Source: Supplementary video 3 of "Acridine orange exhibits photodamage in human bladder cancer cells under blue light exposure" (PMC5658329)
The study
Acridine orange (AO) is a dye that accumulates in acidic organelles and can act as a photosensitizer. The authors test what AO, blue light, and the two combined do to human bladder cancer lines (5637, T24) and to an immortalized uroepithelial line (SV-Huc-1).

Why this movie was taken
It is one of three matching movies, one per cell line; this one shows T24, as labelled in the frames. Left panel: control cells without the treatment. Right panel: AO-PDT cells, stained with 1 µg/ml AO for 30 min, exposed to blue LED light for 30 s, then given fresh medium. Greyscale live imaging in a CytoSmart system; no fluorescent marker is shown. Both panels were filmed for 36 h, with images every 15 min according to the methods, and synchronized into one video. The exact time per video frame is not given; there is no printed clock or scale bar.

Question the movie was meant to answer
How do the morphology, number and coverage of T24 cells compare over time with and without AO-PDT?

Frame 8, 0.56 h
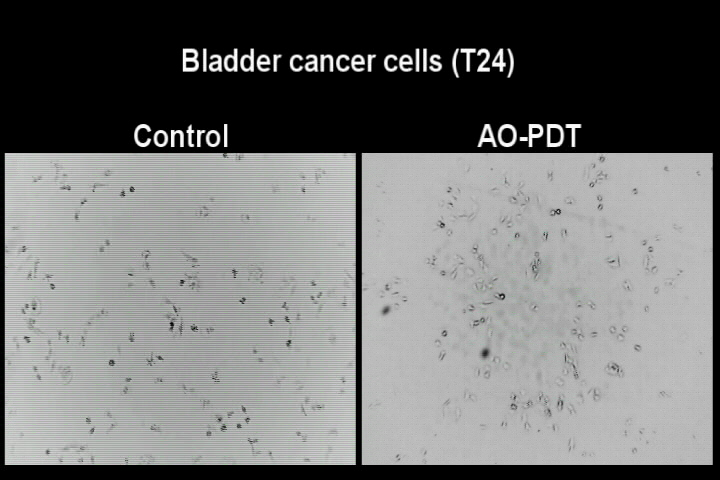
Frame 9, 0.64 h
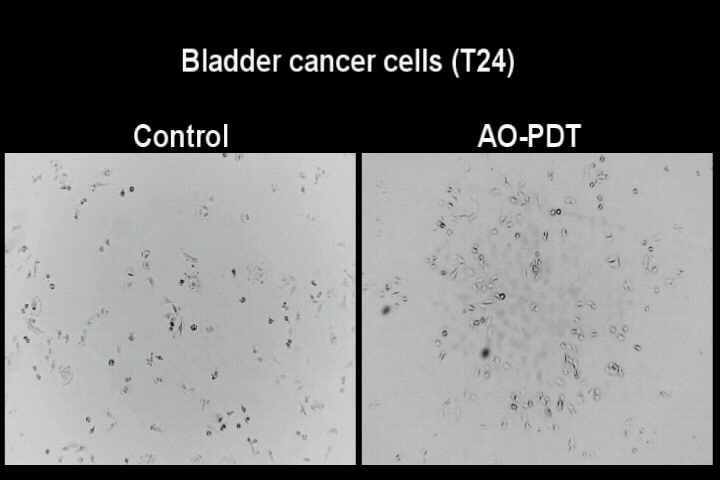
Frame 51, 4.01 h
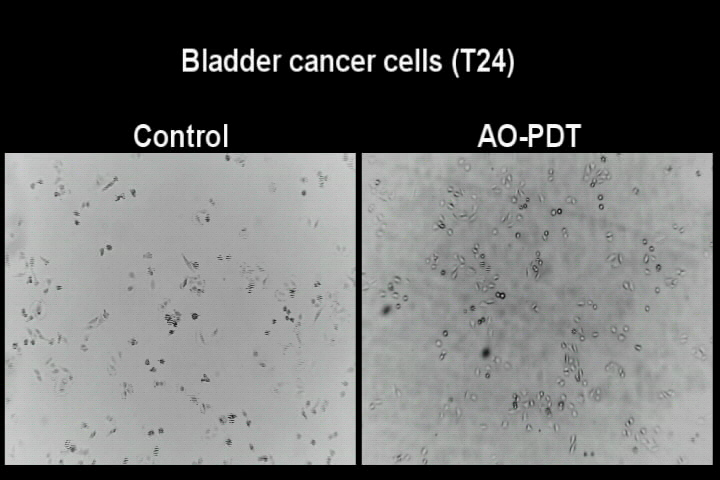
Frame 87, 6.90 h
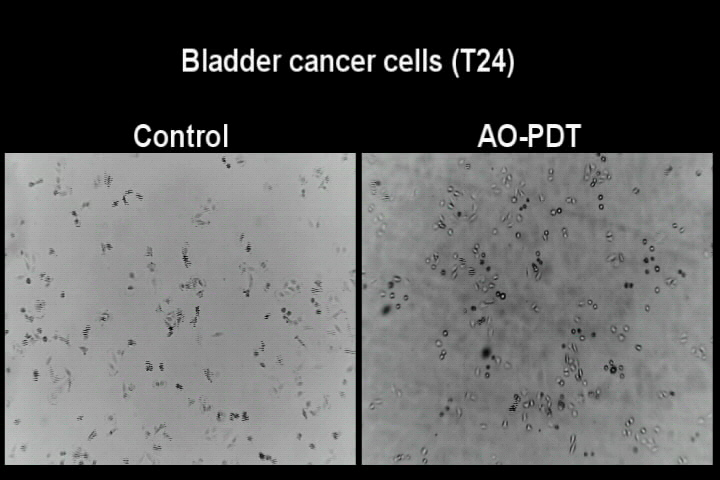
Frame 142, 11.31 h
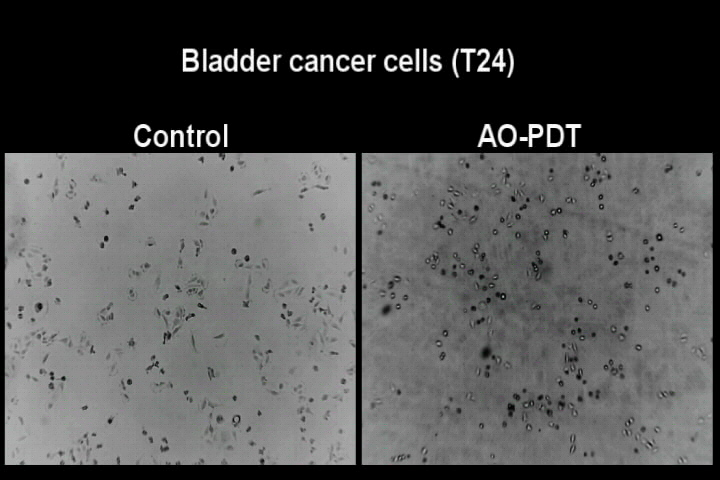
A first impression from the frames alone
Failure proceeds in separate steps: movement stops first, spindles shorten over hours, then cells darken abruptly. Fewer than a tenth of treated cells shift by 0.64 h against about a third of controls, while their spindle shapes still look normal. Spindles then shorten gradually to bright-centred ovals between about 1 and 4 h, and darkening starts only at about 4 h, each switch often taking a single exposure. The early arrest looks shared by nearly all cells, but darkening is spread over many hours. One reading is that light quickly freezes actin or adhesion dynamics, for instance by energy loss or protein oxidation, and a later cell-specific threshold triggers collapse. This separates a cytostatic and motility effect from death, which the background does not do. The groups may have differed in motility beforehand, because no pre-light images are shown.

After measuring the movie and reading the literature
Treated cells barely move, then many collapse abruptly
After acridine orange and blue light, detected bladder cancer cells move far less than untreated cells within the first hours of filming, and about half of the objects that end up dark (71 of 133 in one field) do so in an abrupt step, at different times between about 3 and 15 hours.

The movie cannot show that light stopped the cells: there are no frames before light and no dye-only or light-only fields. My attempt to measure collapse in the other movies returned nothing, so that part rests on one T24 field without a negative control.

Treated T24 cells do move much less. The 450 frames hold about 126 exposures. Over exposures 2-6, about 25 of 78 control objects but 3 of 51 treated objects moved more than 2 pixels; over 6-10 it was 25 of 79 against 0 of 38. Injected shifts of 3 pixels or more were recovered in 83-94% of patches; 2-pixel shifts were mostly missed. The first reader placed the difference at 0.64 h. There it is about 12 of 72 against 1 of 57 by one measure, and a second measure and the first single step show no difference. A clear difference by about 1-2 h is safer.

The proposed slow shortening is undecided. The elongated fraction fell from 0.28 to 0.12 by 2.3 h, as the reader said, but was 0.31 at 3.2 h and 0.50 at 5.8 h, with few objects. By eye, some spindles persist for hours and then round up and darken together.

Abrupt darkening is real in a subset. Of 133 objects dark at 15 h, 71 show an abrupt step, at a median of 8.9 h and 80% of them between 5.5 and 13 h; 62 do not. A cruder test found 46 of 136, some caused by camera gain. Neighbours collapse at different times, which focus or gain cannot explain, but contrast drift inflates the total of dark cells.

Low movement repeats in both other movies, one field each: 5637, about 42 of 67 against 2 of 47 in one step; SV-Huc-1, 21 of 67 against 3 of 58 at exposures 10-14, though nearly equal at 2-6. SV-Huc-1 was reported as spared, and its coverage still rises (Fig S1A), so complete stasis is unlikely.

The paper reports viability, ADP/ATP, caspase activity and coverage, not movement or single-cell timing in what I read. Energy failure is a fair inference from Fig 6A, untested here. T24 viability is already about 65% at 1 h, so a motility effect separate from dying is not established. Acridine-orange photodamage ending in abrupt retraction is known in HeLa (PMC8616321). What remains new is the counts and timing in bladder lines, and a tentative loss of movement in SV-Huc-1.

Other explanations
(a) Many cells are lethally damaged or dead at film start and darkening is delayed membrane failure. For: WST-1 ~65% at 1 h, high ADP/ATP. Against: ~58% WST-1 at 4 h while 0/38-0/43 detected objects move; SV-Huc-1 stills with 24 h viability ~98% (Fig 5C). ~35%; overlaps the favoured reading. No death marker in the movie.
(b) Photo-oxidative cross-linking of cytoskeleton or adhesions. For: outlines kept. Against: later collapse is quick. No marker; untested. ~15%.
(c) Fields differed beforehand in motility or handling. For: no pre-light images, different focus. Against: same direction in 3 of 3 movies, very large in 5637. ~15%.
(d) Focus, gain or compression artefact. Explains the contrast rise, part of the dark counts and the late steps; not asynchronous events or missing displacement. ~5%.
(e) Reader's three steps with gradual shortening. For: aspect ratio >1.8 fell 0.28->0.12 by 2.3 h and patches drift slowly. Against: the fraction rebounds at 3.2 h and later; some spindles persist. Undecided, ~30%.

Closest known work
Nearest opened: PMC8616321 (passages). AO and an AO derivative under light in HeLa: attached cells lose connections and pseudopodia, shrink, bleb, and membranes abruptly retract to the nucleus. Same: staged AO photodamage with an abrupt end. Different: propidium-iodide imaging in HeLa; no displacement counts or spread of collapse times over ~3-15 h in the passages read. Left as new: those counts in bladder lines, and reduced movement in SV-Huc-1.
PMC10096141 (passages): porphyrins plus light and colon-cell migration; effects vary by assay and cell, F-actin unchanged. Different dye, no death sequence.
PMC5658329 (source, opened): same movies; viability and coverage, not movement.
Abstracts only: PMC6884812 (MPPa-PDT suppresses MCF-7 migration); PMC5808065 (photodynamic action impairs mitochondrial metabolism).

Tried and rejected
Sequential stabilisation with consecutive matching gave near-zero correlation for 5637 control; replaced by pairwise registration over a wider search, and frames show real large movement. Fixed-ROI brightness steps mixed in gain changes; kept as the weaker estimate (46 of 136). Aspect ratio by segmentation is underpowered (10-30 objects) and points both ways. The spindle gallery had 9 ROIs and its second page failed. Collapse in 5637 and SV-Huc-1 and persistence in controls returned no output. Events in a check were selected for abruptness, nearby minima may count one cell twice, and no untreated panel was run as negative control. Four main-movie and 24 5637 exposures had imperfect clean frames. The second movement metric did not separate T24 panels before 0.6 h.

